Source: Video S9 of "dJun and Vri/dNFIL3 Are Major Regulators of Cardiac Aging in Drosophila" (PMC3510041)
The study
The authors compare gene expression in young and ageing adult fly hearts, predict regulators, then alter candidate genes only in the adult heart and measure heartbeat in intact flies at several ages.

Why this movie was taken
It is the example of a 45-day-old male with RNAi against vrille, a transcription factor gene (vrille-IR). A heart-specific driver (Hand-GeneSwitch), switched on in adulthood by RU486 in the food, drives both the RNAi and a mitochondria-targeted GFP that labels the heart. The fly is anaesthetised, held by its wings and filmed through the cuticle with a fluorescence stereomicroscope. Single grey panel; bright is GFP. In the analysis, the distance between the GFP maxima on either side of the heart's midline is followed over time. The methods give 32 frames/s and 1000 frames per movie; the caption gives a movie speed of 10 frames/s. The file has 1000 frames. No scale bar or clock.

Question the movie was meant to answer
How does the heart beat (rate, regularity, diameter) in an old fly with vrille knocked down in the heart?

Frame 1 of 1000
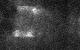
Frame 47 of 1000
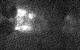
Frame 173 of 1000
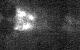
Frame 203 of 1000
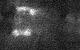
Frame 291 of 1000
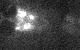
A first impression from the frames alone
The relaxed segment is longer along the heart axis during the four-frame episodes. The notes record only dimming and displacement of the distant region. In the relaxed states of the fast episodes (1, 29, 713, 685, 941, 970) the two clusters on the clearer wall lie about a quarter farther apart along the tube than in the relaxed states of the five-frame rhythm (143, 200, 407, 571, 859, 895), judged by eye on the contact sheets. The cluster at the wider end hardly moves, while the narrower end and the distant region shift away from it. At 428, in the pause before an episode, the spacing is still short. The segment therefore seems stretched and not simply carried along. Inference: when the impulse comes from beyond the narrower end, that neighbouring region shortens first and pulls on this one while it is still relaxed, so axial strain would report beat direction. Alternatives are abdominal posture, haemolymph filling, or longitudinal or alary muscle tone changing with beat direction.

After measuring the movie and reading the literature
Fly heart segment lengthens during fast beating bouts
In one old fly, a stretch of heart was about 7 to 23 per cent longer along the body in all five bouts of faster beating than in the slower rhythm between them; a change in beat direction is a likely but unproven cause.

The cause of this effect is not shown. Direction could not be timed in four of five episodes, since each beat lasts two images, and no cuticle landmark was validated.

What is seen is firm. The heart, a tube whose waves can travel either way, alternates between a slower rhythm and five faster bouts, the first already running when the movie starts. In all five the segment is longer than in all four slow bouts, on both walls: 11.4 against 9.2 pixels between clusters on the lower wall, 11.4 against 10.6 on the upper. The gap remains at equal heart width, and texture fits favour stretch plus shift over shift alone.

The first reader's wording needs narrowing. The segment is also carried along, the upper wide-end cluster by 2.4 pixels, and contracted images are longer too. A pull on relaxed tissue is therefore not the whole story.

Does length report direction? In four of four slow bouts the left end narrows just before the right. After the pause at 901-903, the first narrowing image is pinched at the right, with tissue moved right and lengthened. That is one of four onsets; the others skipped the half-contracted stage. Slow onset images sit to the left and are shortest. Against this, slow images that are re-widening are right-pinched as well, the difference at 20-21 pixels width goes the other way, one other episode onset gave no support, and image 905 is not right of its own episode median. I put reversal with axial pull at about one half. Length switches within one or two images at four of four onsets, quick for posture, but slow translation suggests a sustained part. Filling, muscle tone, optics and beat rate itself remain open.

Of five other movies, one, S6, repeats it weakly: seven of eight bouts exceed every non-bout median, one overlaps. Bouts there were chosen by brightness of the far end and direction was not measured; single images look right-pinched. S6 has no vrille RNAi, so similar lengthening can occur without it. The other four resolved no such bouts and are not controls.

The source paper measures diameter and timing from one row across the heart; both figures with vrille-IR were viewed, and neither these nor the passages read treat direction or length. Reversal in adult flies is known, including in PMC5362267. What may be new is the bout-dependent axial length, not found in checks, though two older papers were unreadable. A faster camera with a cuticle landmark would decide.

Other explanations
1. Haemolymph filling differs by bout (0.18). For: 431 is both longest and widest (29 px). Against: at matched width lower spacing still differs by about 2 px. Pressure not measured.
2. Abdominal posture, or longitudinal/alary muscle tone (0.17). For: translation builds and decays over tens of frames and contracted images are longer. Against: spacing switches in one or two images at 4 of 4 onsets; edge strips show no shift beyond split-half bias while heart windows shift 1.5-2.25, but those strips may be fixed camera or compression background, so this is weak.
3. Tilt, defocus or an occluding cuticle edge (0.10). For: the sharp left edge shifts only about 1 px and could hold the lower wide-end peak; episode heart is dimmer (98 against 105). Against: both walls lengthen, the upper wide-end cluster moves 2.4 px, diameter does not shrink. Tilt alone would need over 30 degrees from flat (inference).
4. Sampling phase (0.05). Episodes catch only two phases. Against: the difference stays in every width bin and in contracted images; equal width need not be equal phase.
5. A faster beat as such, without reversal, lengthens the segment: rate and putative direction change together, so this movie cannot separate them (part of the doubt above).

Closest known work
Nearest opened: PMC5362267 (by keyword): intact unanaesthetised adult flies, kymographs divided into anterograde and retrograde epochs. Same: periodic reversal in the adult fly heart. Differs: passages found do not describe axial length. What is left as new: a segment's axial length changing between bouts.
PMC2944847 (opened by keyword): mosquito reversal with ventral abdominal contractions in anterograde periods; a lead for the posture rival; measures haemolymph flow, not heart length.
PMC3713048 (abstract only): FlyNap lowers the mosquito's anterograde share; a lead only.
Dulcis & Levine 2005 and Wasserthal 2007 were cited there but not readable here and may describe axial motion. Searches in checks found no paper on axial strain of an insect heart.

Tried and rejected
Phase lag as proof of reversal: period 2.0 images in four episodes, possible alias in the fifth. Right-pinched images inside episodes as proof: slow re-widening images look alike. Automatic episode onset: only one image, 735, which does not support the pull. S6 dark line as landmark: template contaminated by heart (dx 0.06 against -1.45). S6 contracted spacing: unreliable and not longer in bouts (7.8 against 8.0, SD 4-5). Sliding lag against spacing in S1, S2, S6, S7, S8: absolute r 0.31 or less; it was -0.71 in S9, but the lag there is subject to the same sampling limit. Edge strips as landmarks: weak. Not run: separating rate from direction, and a validated cuticle landmark.

